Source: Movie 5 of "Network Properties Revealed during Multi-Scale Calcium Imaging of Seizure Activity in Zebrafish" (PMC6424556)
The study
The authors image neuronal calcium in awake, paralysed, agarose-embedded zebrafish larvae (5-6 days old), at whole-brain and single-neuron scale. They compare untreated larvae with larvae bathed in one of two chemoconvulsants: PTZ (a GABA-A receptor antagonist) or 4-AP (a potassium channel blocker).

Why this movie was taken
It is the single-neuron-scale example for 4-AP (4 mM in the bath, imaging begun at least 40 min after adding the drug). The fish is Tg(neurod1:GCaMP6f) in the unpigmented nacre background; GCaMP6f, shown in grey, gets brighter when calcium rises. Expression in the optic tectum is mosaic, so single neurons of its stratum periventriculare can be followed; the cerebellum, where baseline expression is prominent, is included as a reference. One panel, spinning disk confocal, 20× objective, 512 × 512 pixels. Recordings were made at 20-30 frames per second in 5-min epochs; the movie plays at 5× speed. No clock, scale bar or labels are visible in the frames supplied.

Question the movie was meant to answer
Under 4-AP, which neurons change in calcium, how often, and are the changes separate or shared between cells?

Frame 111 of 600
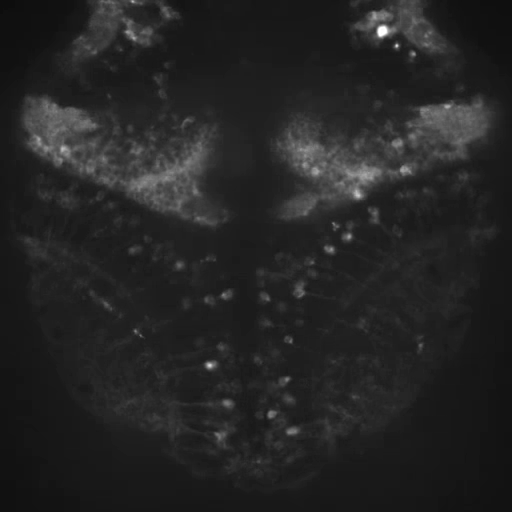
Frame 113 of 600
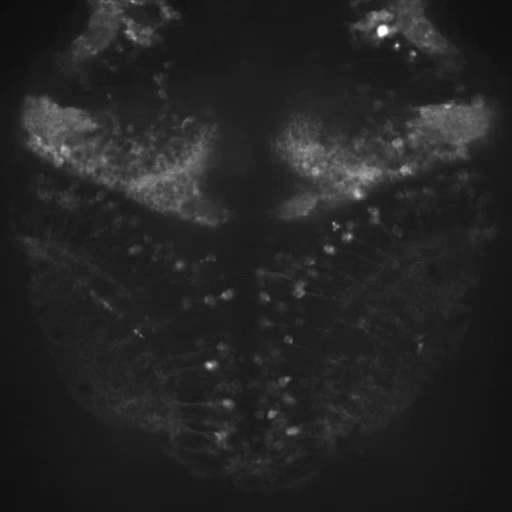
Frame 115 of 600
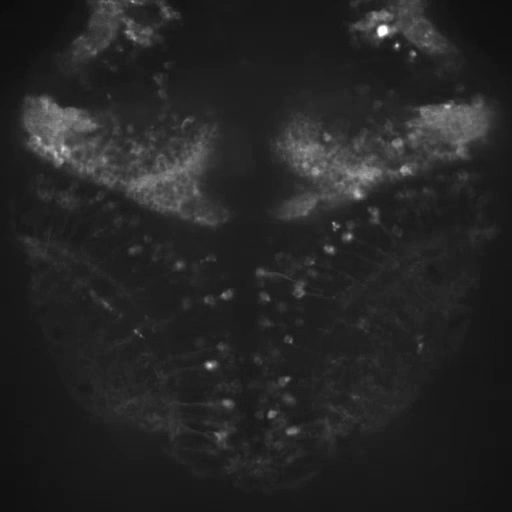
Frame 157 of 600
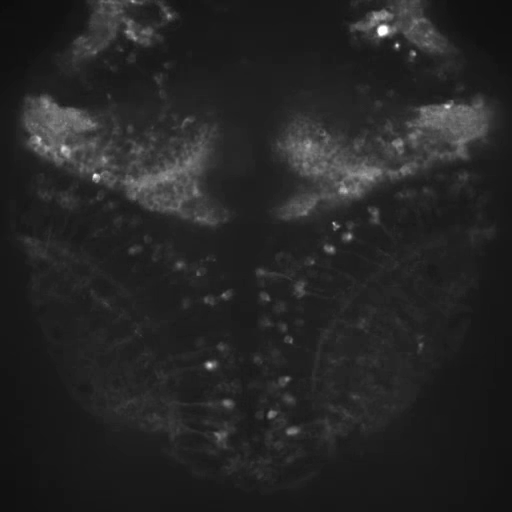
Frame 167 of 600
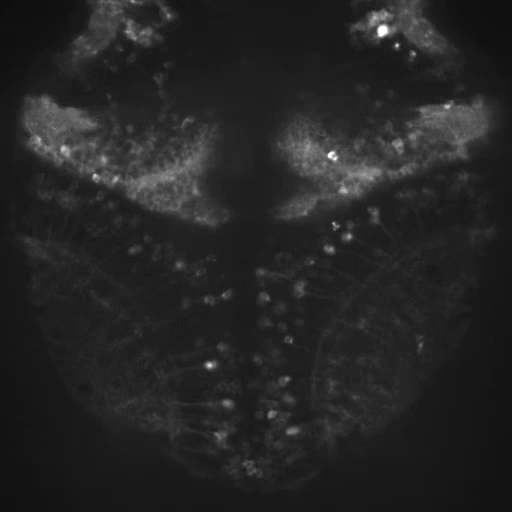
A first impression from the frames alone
A tectal cell enters a plateau of about 250 frames at the first large bilateral event. Seen: soma and a tapering lateral process brighten around frames 110-115, as the cerebellar event builds, and stay bright through frames 115-345 before fading. Most other transients last about 14-24 frames. Inference: the cell may have switched into persistent firing, have impaired calcium extrusion, or not be an ordinary neuron (a glia-like cell with a thick radial process is possible, though the neurod1 driver argues against it). The shared onset suggests that a brief network input triggered a long-lived state.

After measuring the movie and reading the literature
One tectal neuron stays lit unusually long
In a 4-AP-treated zebrafish larva, 1 of 51 measured midbrain spots, a single nerve cell, switched on within about five frames and stayed bright for about 250 of the movie's 600 frames, with sags and recoveries that suggest slow calcium clearance topped up by renewed activity; the cause is untested.

Three things cannot be shown from this movie: that the cell fired throughout, that a network event triggered it, and that 4-AP matters. What is seen is one cell, once.

That event is real. A neuron beside the midline, with one lateral process, rose from 38 to 67 grey levels between frames 110 and 115 and stayed above half its maximum until frame 362. It is the longest of 181 regions measured; the median lasts 23 frames. It alone, 1 of 51 tectal regions, combines a step onset with 200 or more frames; the control has 0 of 33 tectal regions, which is no difference, and the PTZ clip is too short to test well. Drift was at most 0.25 px, the background was flat, and the signal crossed codec keyframes without a jump. The codec holds pixels for up to 24 frames, so exact onset timing should not be trusted.

The "plateau" has structure. It falls to 87% of its early level by frames 160-170 and returns to 97%, while eight other bright somata did not dip. It peaks again at 218, 251 and 310, then decays with a time constant near 85 frames. One burst with slow clearance predicts 42-46 at frame 311, where 67 is seen. The sags fall at 77-102 frames, close to the final decay, although this depends on the assumed baseline. My preferred account is therefore a slow-clearing neuron boosted repeatedly. Uninterrupted low firing remains possible. Distal process sites fell earlier than the soma, which fits neither account neatly and may reflect overlapping neurites.

A glial cell is unlikely: the process thins and ends in a beaded field in the same layer as a neighbouring neuron's, and the rise takes about five frames. No marker tests this.

A bilateral trigger is only suggestive. The onset lies in a cluster of cerebellar onsets, but 19.5% of frames lie as close to a comparable peak, 0 of 3 similar later events started a plateau, and ripple correlation with the cerebellum matched a background patch.

Long events also occur untreated: 9 of 116 control regions last 100 frames or more, against 4 of 181 here, mostly with gradual onset.

I opened all five figures; there are no supplements. The source paper, the nearest known work, counts events and ensembles, and I found no single-cell durations. Its 10-second baseline would flatten this plateau. What is left as new is one unexplained long event of a familiar kind. Interest is low to moderate.

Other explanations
1) Continuous persistent firing or an intrinsic plateau/bistable state without renewed input: about 20%. For: step onset, long duration, 4-AP blocks repolarising potassium currents (established knowledge). Against: the sag at 165 at nearly the final clearance rate, then recovery. Not excluded.
2) Slow calcium clearance alone after one burst: about 5%. For: slow decay here and in two other tectal cells (tau about 137). Against: cannot give 66.9 at frame 311.
3) Radial glia or another non-neuronal cell: about 3%. For: midline soma, single lateral process, long signal. Against: the neurod1 driver, a process that thins and ends in a beaded field within the same layer reached by the neighbouring neuron at (299,293), with no endfoot seen, and a rise within about 5 frames. Published cerebellar radial-glia events last about 11 s at 5 dpf, with a rise time of about 4 s in control fish of the heptanol experiment (PMC8706707). No marker is available.
4) Damaged or calcium-overloaded cell: about 4%. It returns towards baseline (41 against 38) and shows no swelling in the sheets seen.
5) Drift, focus, compression or neuropil spill: about 3%. Drift at most 0.25 px, flat surroundings, other somata stable, continuous across keyframes. Fast ripple correlation with the cerebellum (r=0.35, shift p=0.054) is no better than that of a background patch (0.37), so it is not evidence of shared input.

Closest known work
Nearest opened: PMC6424556 (source): same movie; 4-AP raises tectal event rate. Left as new: one long, structured single-cell event that its event counting does not describe.
PMC11452489 (opened in part): plateau depolarisations underlie strong GCaMP6f/OGB1 transients in cultured neurons; same idea that calcium may report plateaus, but the spikeless plateaus there last 200-500 ms, and it is not zebrafish or 4-AP.
PMC8184515 (opened in part): same laboratory and neurod1:GCaMP6f line; prolonged "cascades" in stxbp1b mutant tectum; population events, not one neuron.
PMC6707163 (opened in part): PTZ zebrafish with cell-resolved neurons and glia, increased tectal activity preictally; no single-cell plateau in the passages read.
PMC8706707 (opened in part): cerebellar radial-glia calcium events of about 11 s at 5 dpf; slow calcium, different cell type and region.
PMC8075578 (searched inside, no match for decay/duration/sustained). PMC12295800 (abstract only, not opened): 4-AP interneurons entering depolarisation block in mouse slices.
Ten title-and-abstract searches gave no paper on single tectal neurons with step-onset plateaus under 4-AP; such searches can miss results inside papers. Prolonged calcium elevation and slow-decaying neurons are a familiar kind of event (established knowledge).

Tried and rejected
Held or spliced frames, drift and focus (rejected). One burst with slow decay (rejected). Ripples locked to cerebellar events (not separable from background). Onset clustering among tectal cells: the richest tectal window is around frame 152, not 108; codec refreshes run high at 153-158 as well as at 109-113, so both clusters may be partly codec timing. 4-AP specificity (1 of 51 against 0 of 33 tectal ROIs: not shown). Absolute time: Movie 3 (1,800 frames, two PTZ events) fits about 20 Hz against the paper's one to two events per minute, whereas the PTZ event half-width in Movie 6 (32 frames) against Fig. 5A and the tectal onset count here (84 in 51 ROIs, against about 5.6 per neuron per 5 min read by eye from Fig. 5C) favour about 5-7 frames per second; unresolved, so durations are kept in frames. Glia by shape (not supported).

